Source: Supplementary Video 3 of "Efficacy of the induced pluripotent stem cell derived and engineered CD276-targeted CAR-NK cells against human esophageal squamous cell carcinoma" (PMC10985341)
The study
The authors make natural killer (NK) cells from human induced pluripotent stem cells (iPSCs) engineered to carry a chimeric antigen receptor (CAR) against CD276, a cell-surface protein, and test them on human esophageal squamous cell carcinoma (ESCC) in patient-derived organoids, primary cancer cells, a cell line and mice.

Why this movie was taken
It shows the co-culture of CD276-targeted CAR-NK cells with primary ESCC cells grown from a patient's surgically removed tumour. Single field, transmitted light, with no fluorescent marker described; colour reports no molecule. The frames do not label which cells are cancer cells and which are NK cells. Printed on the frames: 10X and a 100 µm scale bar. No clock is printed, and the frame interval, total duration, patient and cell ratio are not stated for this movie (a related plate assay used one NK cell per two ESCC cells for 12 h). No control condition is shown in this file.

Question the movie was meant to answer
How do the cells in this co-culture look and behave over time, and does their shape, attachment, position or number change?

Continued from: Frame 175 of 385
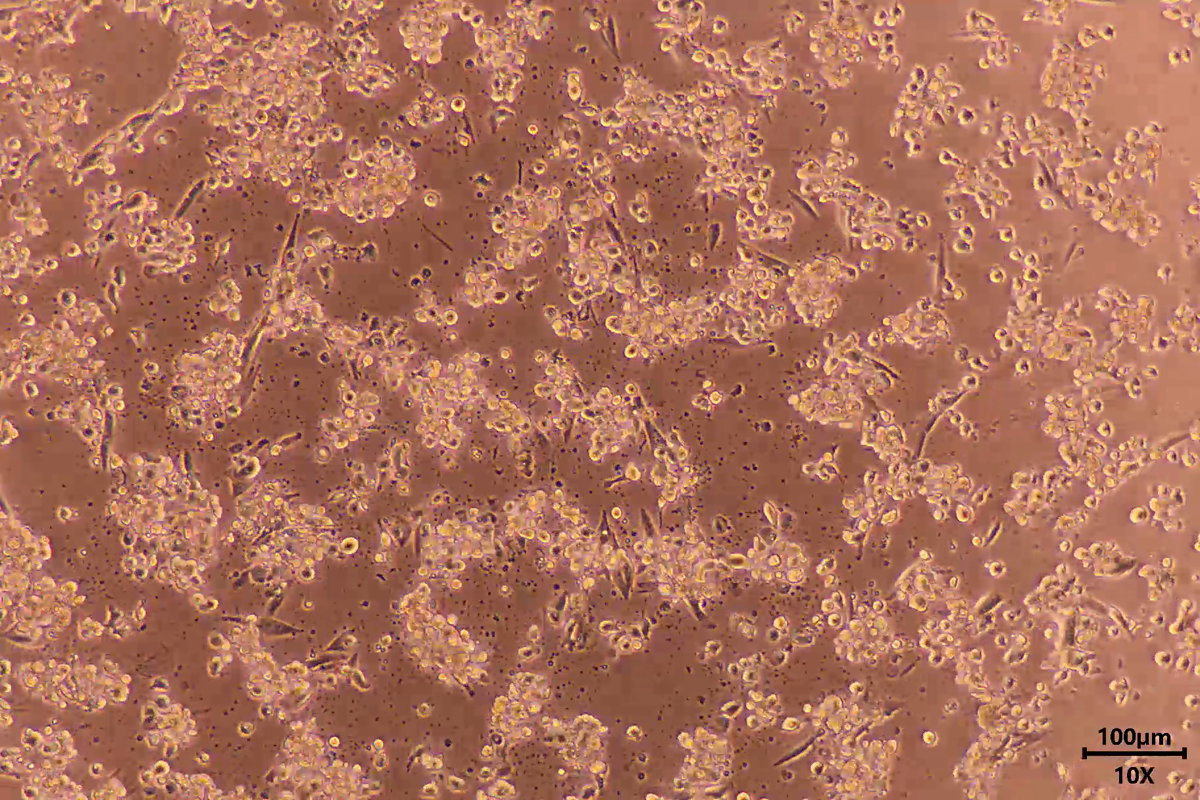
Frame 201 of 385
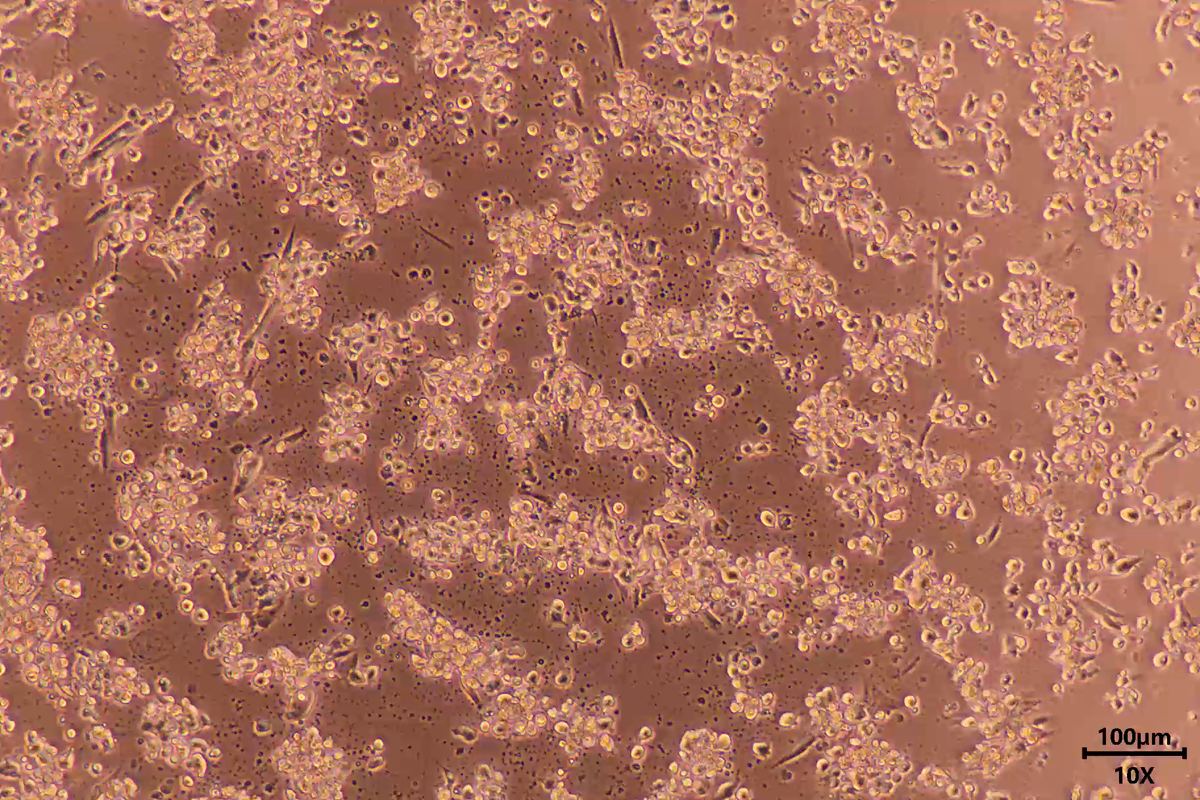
Adhesion loss is now reaching holdouts, while the round cells, probably mostly NK cells, regroup around them. The long curved spindle on the right keeps its reach for most of this interval, then shortens to a stub. Below the central band, dark spread cells first change shape and then give way to a few compact bodies, so a retracting cell can hold out for a while before failing. In the upper left, the strand that had lengthened shortens and thickens, so that gain did not last.

Along the central band, pointed spindles are plain at first, then progressively hidden as round cells close into a continuous mass. Burial could therefore explain some of these disappearances, including those noted earlier. The diagonal cord below, which had parted, joins up again, confirming that these contacts are dynamic.

A slender cell still stretches along the edge of a central clump. Slow, uneven cytotoxic injury fits, but contraction remains possible and death inside clumps is unseen.

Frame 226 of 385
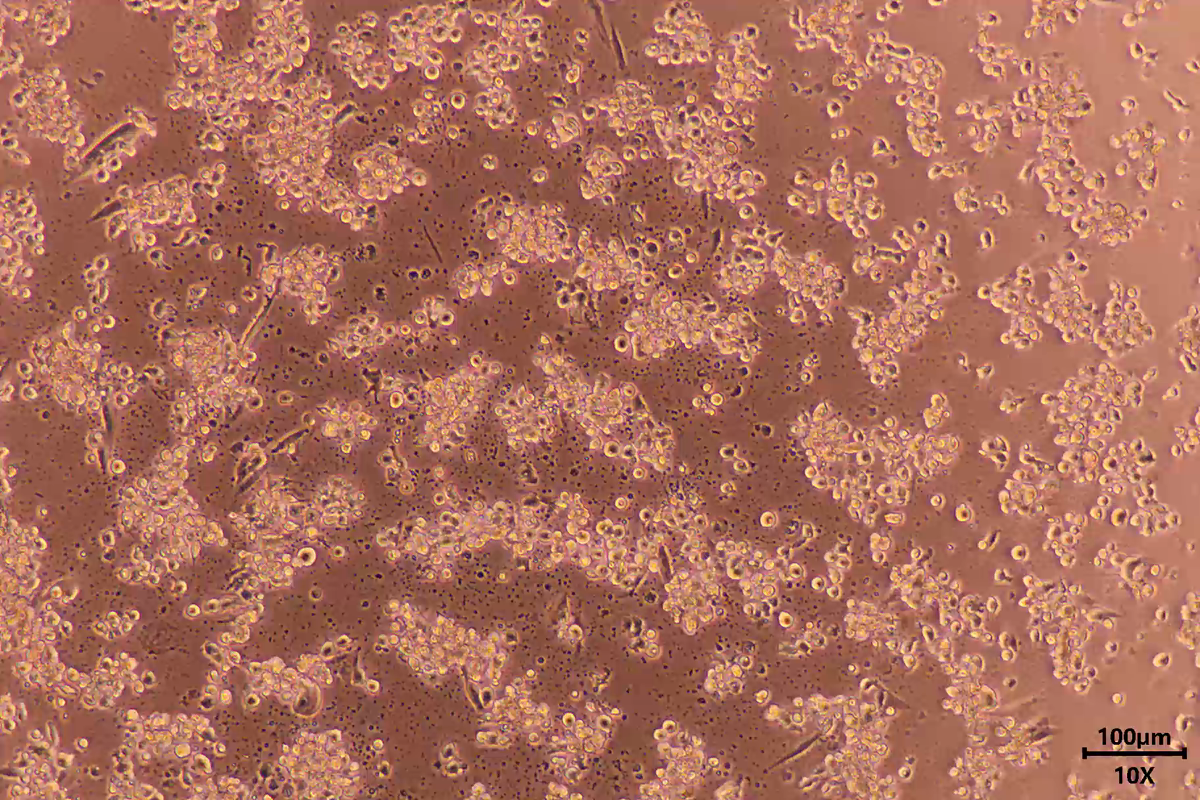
Links between clumps are failing, so the culture is becoming an archipelago of compact islands. To the right of centre, a long chain of round cells, probably mostly NK cells, breaks stepwise into short heaps; the column joining the central clump to the band below also disappears, and the diagonal cord parts again. NK–NK adhesion probably keeps each island together as the spread cells that scaffolded the links lose reach.

Left of centre, the spindle bridging two clumps loses its upper tip early, while its lower shaft still holds, suggesting that one cell's anchors can fail separately. Nearby, a clump thins to a loose row of cells, showing that some round cells still disperse. Dark, irregular bodies become exposed beside shrinking clumps. They may be remnants of damaged cells, but their origin is unclear.

A flat cell with a long process stays spread beside a packed heap. Uneven injury still fits, although contraction and burial remain alternatives.

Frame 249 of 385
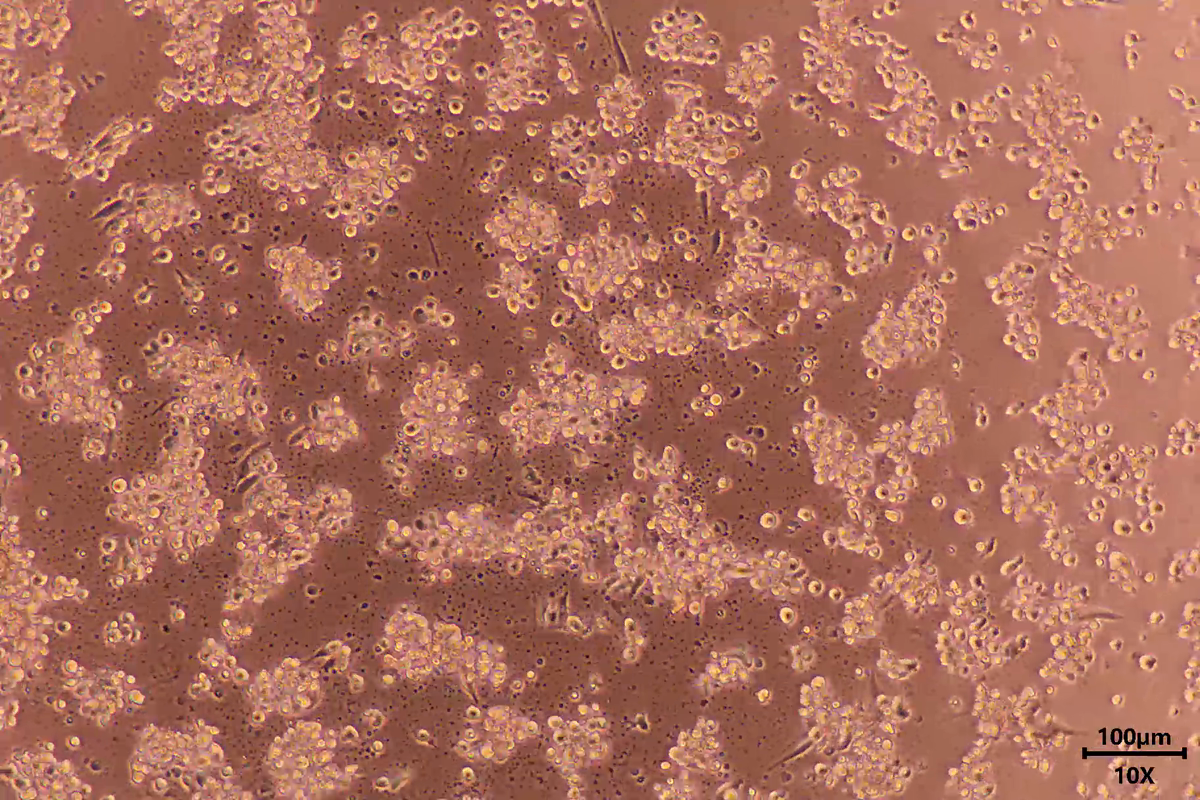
The remaining stretched cells are giving up their reach while the islands they linked round up. The spindle left of centre, which had lost its upper tip, keeps its lower shaft for about half this interval, then vanishes quickly, leaving the upper clump isolated. Its last anchors probably failed, with tension pulling it into the lower clump. The spindle just below shortens later, and in the upper left a long cell loses its tip only near the end as round cells cover it, so burial could contribute there.

At the centre, two neighbouring clumps touch, merge and compact into one rounded island, as expected if adhesion among round cells, probably mostly NK cells, pulls them together once the scaffold beneath gives way.

Recovery of reach still occurs: below the central band, a compact cell extends a long thin process, then shortens and broadens into an angular shape. It can evidently still remodel its skeleton and adhesions, so not every contracted cell is dead. Small dark granules in the clearings become about a fifth denser, so debris of unknown source is still accumulating and injury still looks staggered.

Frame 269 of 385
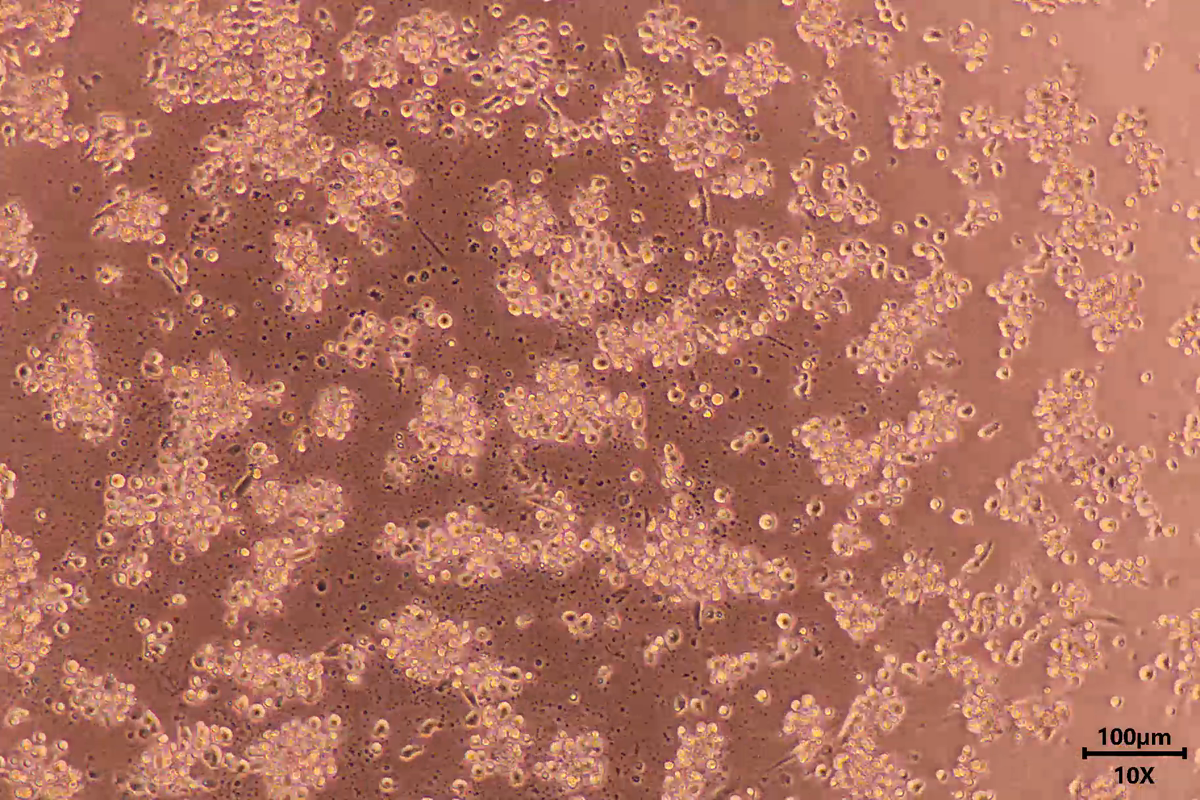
Retraction is finishing at many island edges, leaving rounded groups with few visible stretched cells. Below the central band, the angular cell that had just remodelled loses its corners early, and only a few small, bright bodies remain there. Its recovery was brief, although its death is not shown. At the top centre, a long spindle keeps its reach for most of the interval, then shortens late to a stub. At the left, spindles flanking small clumps shorten or are covered as those clumps round up, so burial remains possible.

Round cells, probably mostly NK cells, still rearrange: the two upper-central clumps broaden into one mass, while a loose chain reaches right from its neighbour. Islands are therefore not fixed end points, and NK–NK adhesion and motility probably continue after the scaffold shrinks.

A thin, bare, straight rod in the upper-left clearing keeps its length of about 40 µm but swings by some 25°. It shows no cell body, so it may be a thin process held at one point or a loose fibre, and is weak evidence of a surviving cell. Granules show no clear surge, so progressive detachment is better supported than a burst of lysis.

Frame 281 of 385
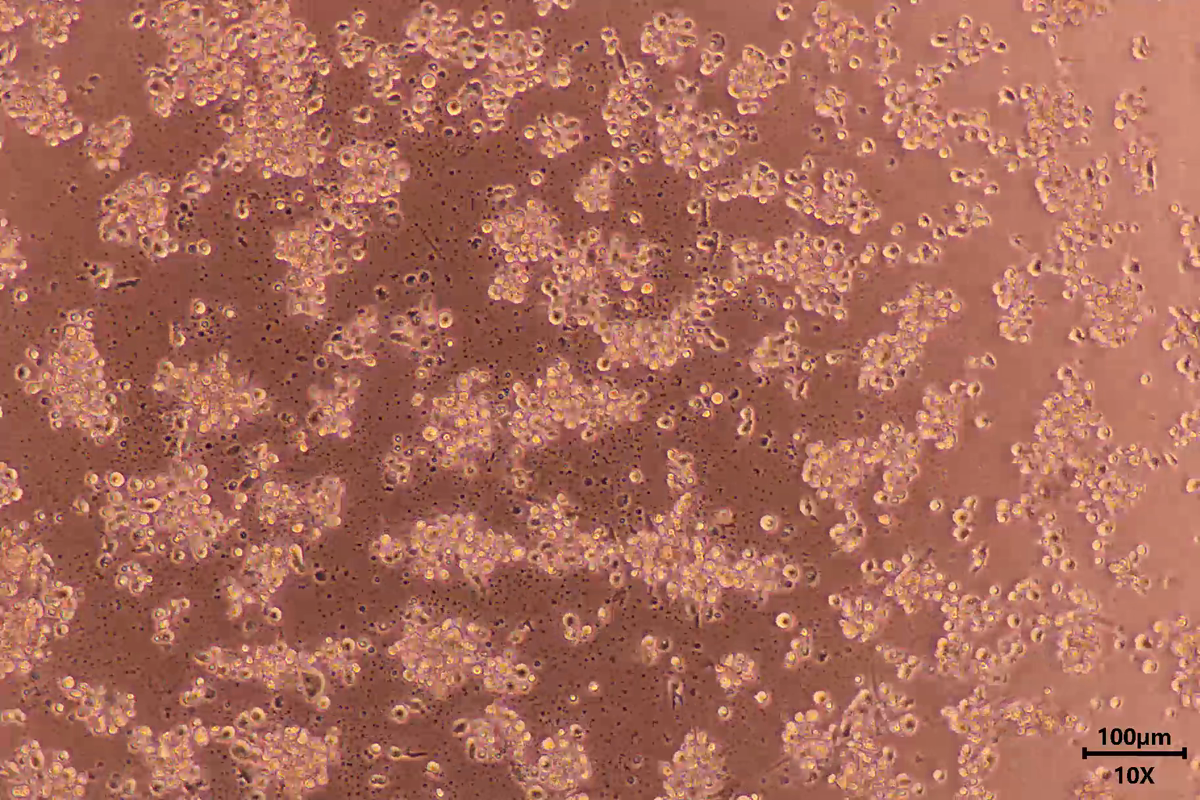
Stretched cells can still let go abruptly, while the islands keep exchanging partners. Right of centre, a slender process reaching about 40 µm from a clump into a clearing keeps its length for most of the interval, then disappears between consecutive frames; a compact clump of round cells, probably mostly NK cells, now lies along its former path. That speed fits a loaded process losing an anchor and recoiling with its riders, rather than slow migration. The bare rod in the upper-left clearing, by contrast, keeps its length and shows no obvious NK contact.

The two middle clumps touch late and join. The upper-central mass instead releases a small cluster above and links to the clump below, whose chain to the right has broken. Adhesion among round cells probably drives this regrouping.

Some anchored cells remain: one shaft below the central band persists, and a small dark process emerges nearby. Others briefly show, then are covered, so hidden survivors remain possible. Granules do not clearly increase, so death is still inferred.

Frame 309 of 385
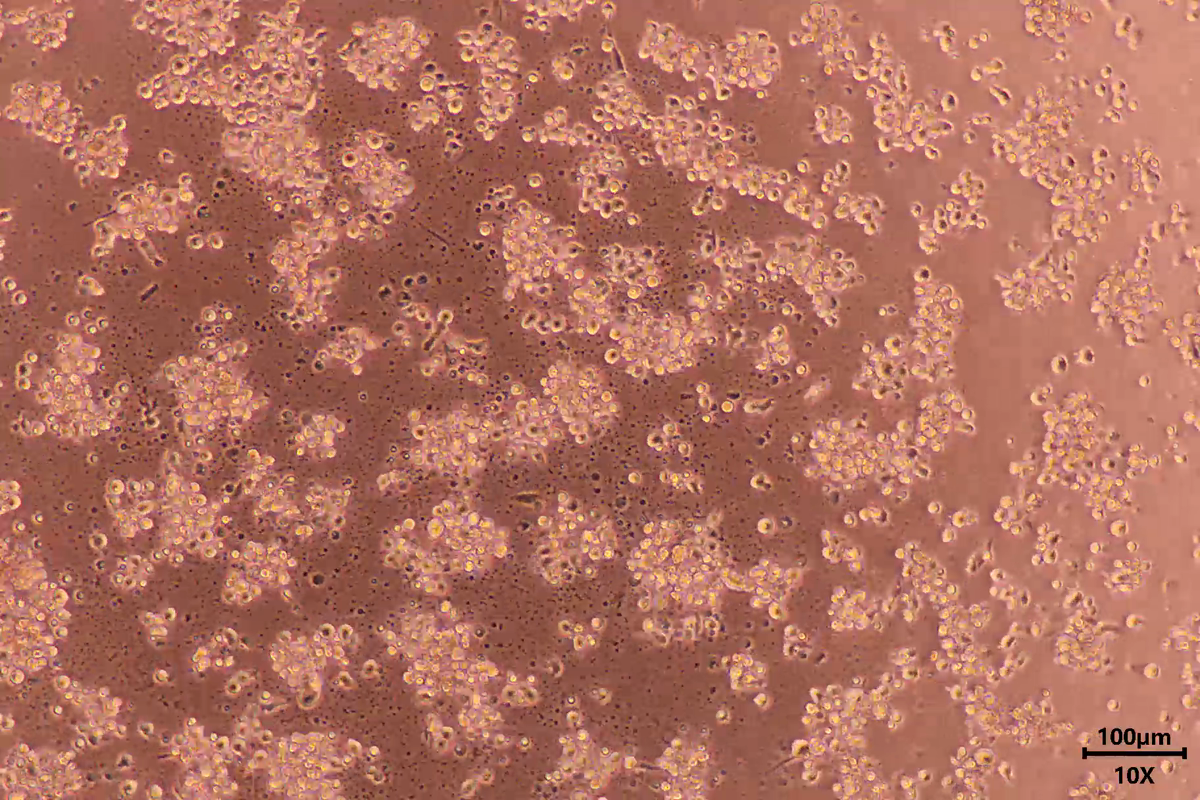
The last long connections are giving way to separate islands, and the regrouping uncovers short adherent cells that were hidden. The band below centre splits in order: its left part pulls free early and rounds up, while the middle part stays in contact with the right-hand mass until late, then separates. The shaft projecting beneath that mass holds briefly, then disappears. Loss of a spread cell could remove the link, with adhesion among round cells, probably mostly NK cells, rounding each piece, although burial of the shaft is possible.

A short dark spindle appears early between two islands and stays; others lie in the left clearings, and a small group becomes exposed late where round cells had clustered. Elongated cells thus persist, though shape alone does not prove they are alive.

The upper-left rod swings by a further 20° or so and stays straight and free of a cell body, more like a loosely held fibre or process than a cell gripping at both ends. At the top, neighbouring clumps join and a diagonal chain forms, so regrouping continues. Granules show no clear surge, leaving death inferred.

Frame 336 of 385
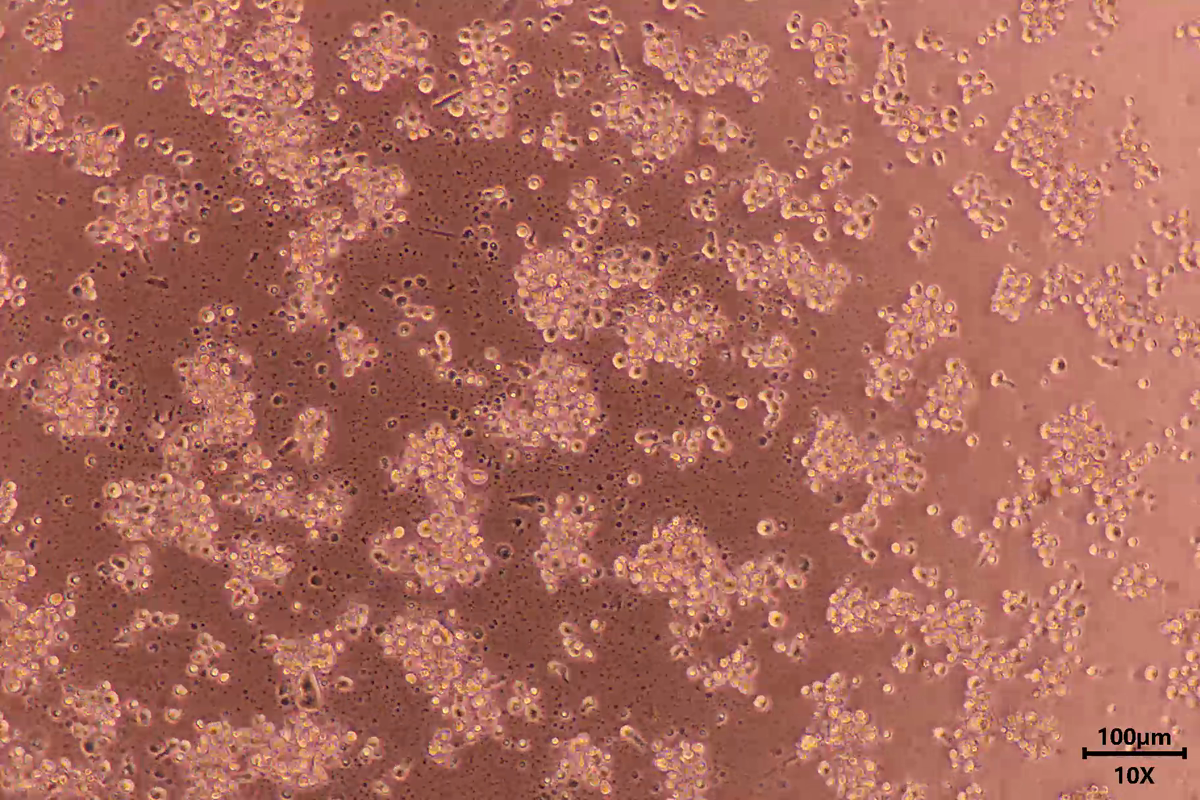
Partner exchange among the islands now dominates, with little spread-cell scaffold left to lose. At the centre, the diagonal band keeps its bridge at first while its left half joins the clump below; the bridge then thins and parts, leaving the right half as a rounded island. The clump above separates early from its neighbour and slowly rounds into a compact disc. The diagonal chain near the top breaks into short heaps, whereas two clumps at the bottom left fuse. Adhesion and motility among round cells, probably mostly NK cells, plausibly drive both outcomes.

The short elongated cells exposed left of centre soon give way to a loose string of round and dark bodies, probably by retraction or cover. In contrast, the dark spindle between two islands persists, and another short one emerges near the top. The upper-left rod swings by another 25° without clearly changing length, again suggesting a loosely held fibre or remnant rather than a spread cell. Granules show no clear surge; surviving attachment remains uneven, and death inferred.

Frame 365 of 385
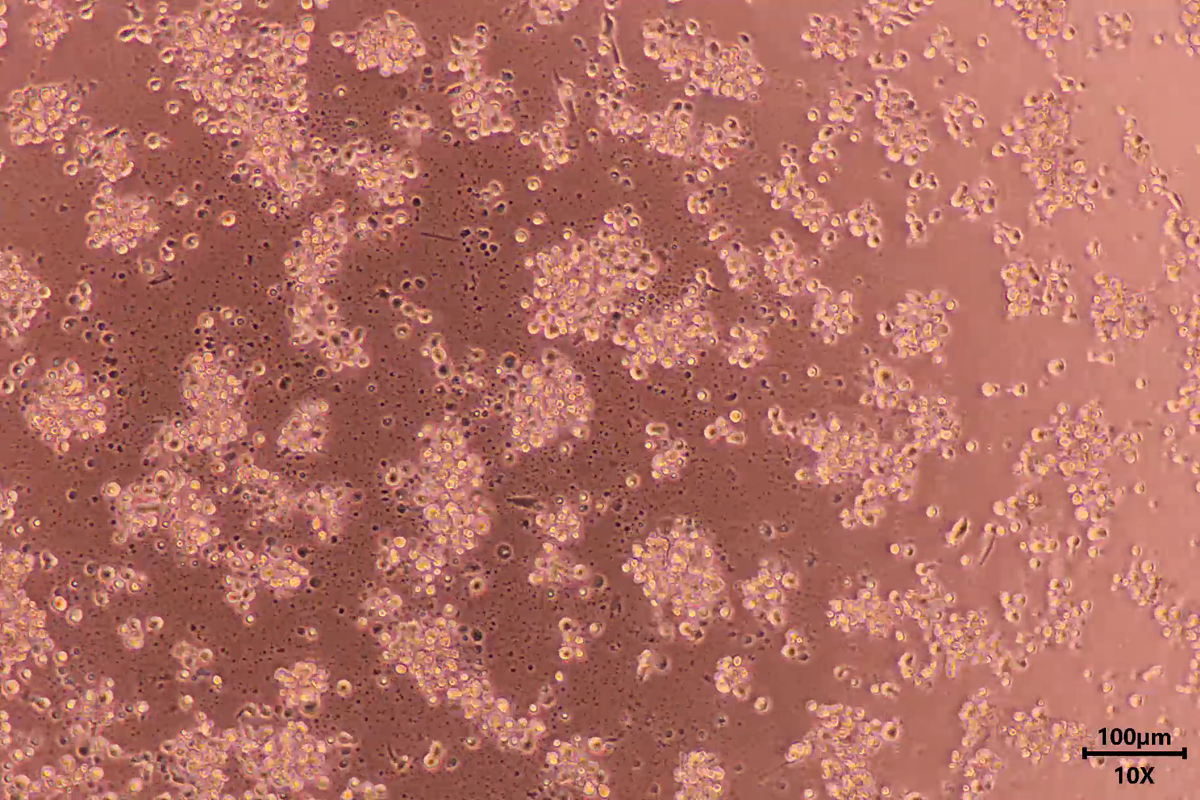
Round cells, probably mostly NK cells, keep re-sorting and are now covering some of the last exposed larger bodies. At the lower left, a thick, pear-shaped body projecting from a clump holds its outline for most of the interval, then round cells spread over its upper part until only its lower rim shows. Burial therefore explains its loss from view, not detachment. Its smooth, wide outline with dark contents would suit a swollen, possibly dying cell, but its identity is unclear.

Below the centre, the right-hand mass sheds its arm and rounds up, and a neighbouring column narrows, then breaks into two small clumps. In contrast, the central disc rejoins the rounded island beside it, so that earlier parting was reversible. Adhesion and motility among round cells probably explain both outcomes.

Near the top, a short spindle has become a longer, thin process and an angular cell is exposed nearby; renewed spreading or uncovering is possible. The dark spindle between two islands and the upper-left rod also remain. Granules show no clear surge, so clearance looks incomplete and death is still inferred.

